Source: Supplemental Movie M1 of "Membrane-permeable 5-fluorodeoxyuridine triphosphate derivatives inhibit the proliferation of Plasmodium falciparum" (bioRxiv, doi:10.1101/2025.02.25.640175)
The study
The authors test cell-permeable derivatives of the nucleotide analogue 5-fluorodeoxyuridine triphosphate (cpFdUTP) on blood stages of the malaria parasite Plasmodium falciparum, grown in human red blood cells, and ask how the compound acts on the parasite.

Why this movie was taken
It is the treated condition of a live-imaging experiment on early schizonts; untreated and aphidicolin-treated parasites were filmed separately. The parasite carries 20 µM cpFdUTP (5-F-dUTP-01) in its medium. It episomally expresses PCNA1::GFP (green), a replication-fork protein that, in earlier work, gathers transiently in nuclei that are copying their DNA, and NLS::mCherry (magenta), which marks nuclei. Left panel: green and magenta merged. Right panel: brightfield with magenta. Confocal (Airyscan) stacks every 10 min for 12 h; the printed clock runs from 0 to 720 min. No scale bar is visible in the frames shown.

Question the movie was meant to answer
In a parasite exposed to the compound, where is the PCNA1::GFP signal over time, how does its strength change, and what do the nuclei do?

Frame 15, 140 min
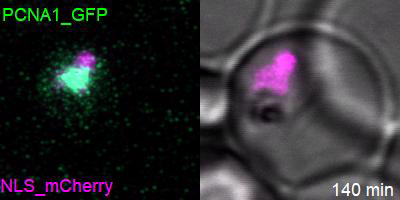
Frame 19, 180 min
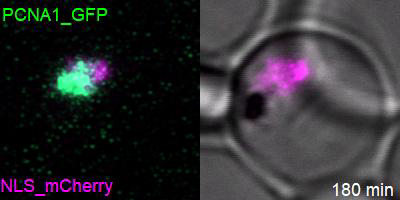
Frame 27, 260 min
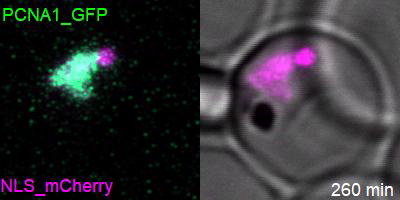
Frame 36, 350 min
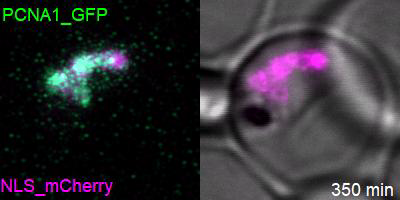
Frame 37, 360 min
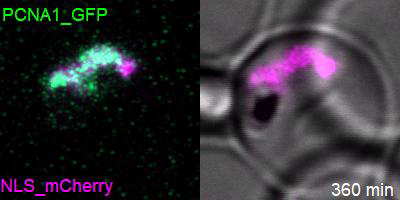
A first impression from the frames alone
PCNA1 is retained for about 580 min with no clean release. PCNA1::GFP gathers between 130 and 140 min and is still enriched on nuclear material at 720 min, with no time point at which it clears. A first S phase took about 50 min in earlier work, and aphidicolin also kept PCNA1 in the nucleus. Slow or stalled forks are therefore the leading inference. The early recruitment is abrupt and draws down the cytoplasmic pool, so the compound does not block clamp loading in this cell; what seems missing is the exit.

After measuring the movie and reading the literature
Long replication-clamp signal loosens after six hours
In one malaria parasite treated with a fluorinated nucleotide, the DNA-replication clamp PCNA1 stays strongly concentrated in the nucleus for about six hours and then loosens at about 510-520 min, apparently only in part, just before the nuclear material separates into two masses.

Limits first: this is one parasite in projection, with no DNA stain and no control film. Nuclear lineages, DNA completion and drug causation cannot be tested here.

PCNA1 is the clamp that holds DNA polymerase on its template and gathers in P. falciparum nuclei that copy DNA. The first reader said it loads at 140 min and never cleanly leaves. Loading is confirmed: between 130 and 140 min the bright tail of GFP jumps from about 169 to 253 and the cytoplasm dims. The compound does not prevent clamp loading in this cell.

The concentrated state does not last to 720 min. Peak intensity and spatial concentration fall at 510-520 min. The nuclear index adjusted for area falls from about 6 to 3.8 at the same time, at three of three thresholds; 0 of 38 frames from 140 to 510 min, but 17 of 20 from 530 to 720, lie within its pre-loading range. Strong residence is thus about 370-380 min.

My first reading, a return to the starting state, did not survive a geometry test. When each frame's own nuclear shape is used to predict the index, the late values lie only 55-66% of the way back. GFP at matched mCherry declines gradually rather than in a step, and the GFP of the dimmest cytoplasm does not recover. The nuclear share of GFP also stays above its starting value. The first reader is therefore right that no complete release is seen, and wrong that nothing changes.

The mCherry material becomes separable into two masses from about 540 min: 9 of 10 sampled frames, against 0 of 12 from 300 to 520 min. Whether that is division after slow copying, division of uncopied DNA, or fragmentation is unknown. Nuclei loading in turn remains possible after about 340 min, although the ratio maps show almost the whole mass, except one PCNA-poor knob, loaded together.

The paper already reports prolonged accumulation and infers stalled forks. Its plot ends 50 min after loading and its normalisation window at 6 h, so the late change is not reported in what I read. Aphidicolin gives the same kind of retention in this line. In mammalian cells hydroxyurea strips PCNA within minutes, so retention is more like slow or Okazaki-rich synthesis; that is inference across species.

Verdict: prolonged retention is in the source paper. What is left is one cell's late, partial loosening, worth checking beyond 6 h in the authors' other six treated parasites.

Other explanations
(1) First reader: exit missing. For: residual enrichment, weight 0.68-0.73 against 0.41 before, no cytoplasmic recovery. Against: peak, Gini and index all fall. As stated (no change) about 15%; in the weaker form "no complete release" it is probably right.
(2) Nuclei loading in turn, merged in projection. For: mCherry peaks 1.6 at 140-240 and 3.4 at 360-460 min. Against: peak count returns to 1.8 at 470-510, so it is a poor nuclear count; nearly the whole mass except the knob is loaded together in the ratio maps. About 20%, mainly after 340 min.
(3) Flattening or rotation alone. For: nuclear area 2,330 to 3,000 px and mCherry thinning at the same step; gradual fixed-mCherry contrast. Against: geometry-based prediction from the plateau stays at 5.3, observed 3.6-3.8. About 25%.
(4) Clamp loss without finished copying, fork collapse or aberrant fragmentation. For: all 20 µM parasites scored abnormal at 48 h. Not separable from slow completion without DNA. About 40%.
(5) Phototoxicity: a 33% slowing was modelled in one repeat with this line, too small alone.
(6) Bleaching or rescaling: below 5%.

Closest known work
Nearest besides the source preprint (opened): PMC10470535 (opened), same sensor line, aphidicolin keeps PCNA1 nuclear "over extended amounts of time". Same: prolonged PCNA1 under a replication inhibitor. Left over: another drug, and a late, partial loosening in one cell.
PMC13408688 (opened, 21, 27): same line; S phase defined by PCNA1, fast first S phases 50 min or less; block prolongs it.
PMC13410754 (opened, 26): intra-S checkpoint hallmarks after MMS.
PMC9980825 and PMC12664211 (opened, 35, 28): reviews of the nuclear cycle.
PMC11765805 (opened, 33): hydroxyurea strips mammalian PCNA within minutes, opposite of retention.
PMC7619431 (abstract read, 34): incomplete Okazaki fragments sequester PCNA in vitro.
PMC4956615 (search abstract only, 13): PCNA retention in elg1 yeast.
Klaus et al. 2022, the founding study, was not found or opened.

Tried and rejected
Bleaching or rescaling: total GFP holds. Repeated frames: smallest consecutive difference 6.9 grey levels. Complete release: my first reading, withdrawn after the geometry test. Sequential short S phases: no dip of the index, but only partly rejected after 340 min. Second loading at 690-720 min: 99th percentile 150-202, too weak. mCherry peak count as nuclear count: non-monotonic, not used. Template regression with uncapped mCherry: 0.25-0.68 in the plateau, unstable; replaced by a knob-capped version. GFP/mCherry for timing: drifts, no sharp end. Eight topic searches, of which two on Plasmodium fluoropyrimidine or nucleotide analogue (22, 30), found no report of late PCNA release; absence from this search is weak evidence.

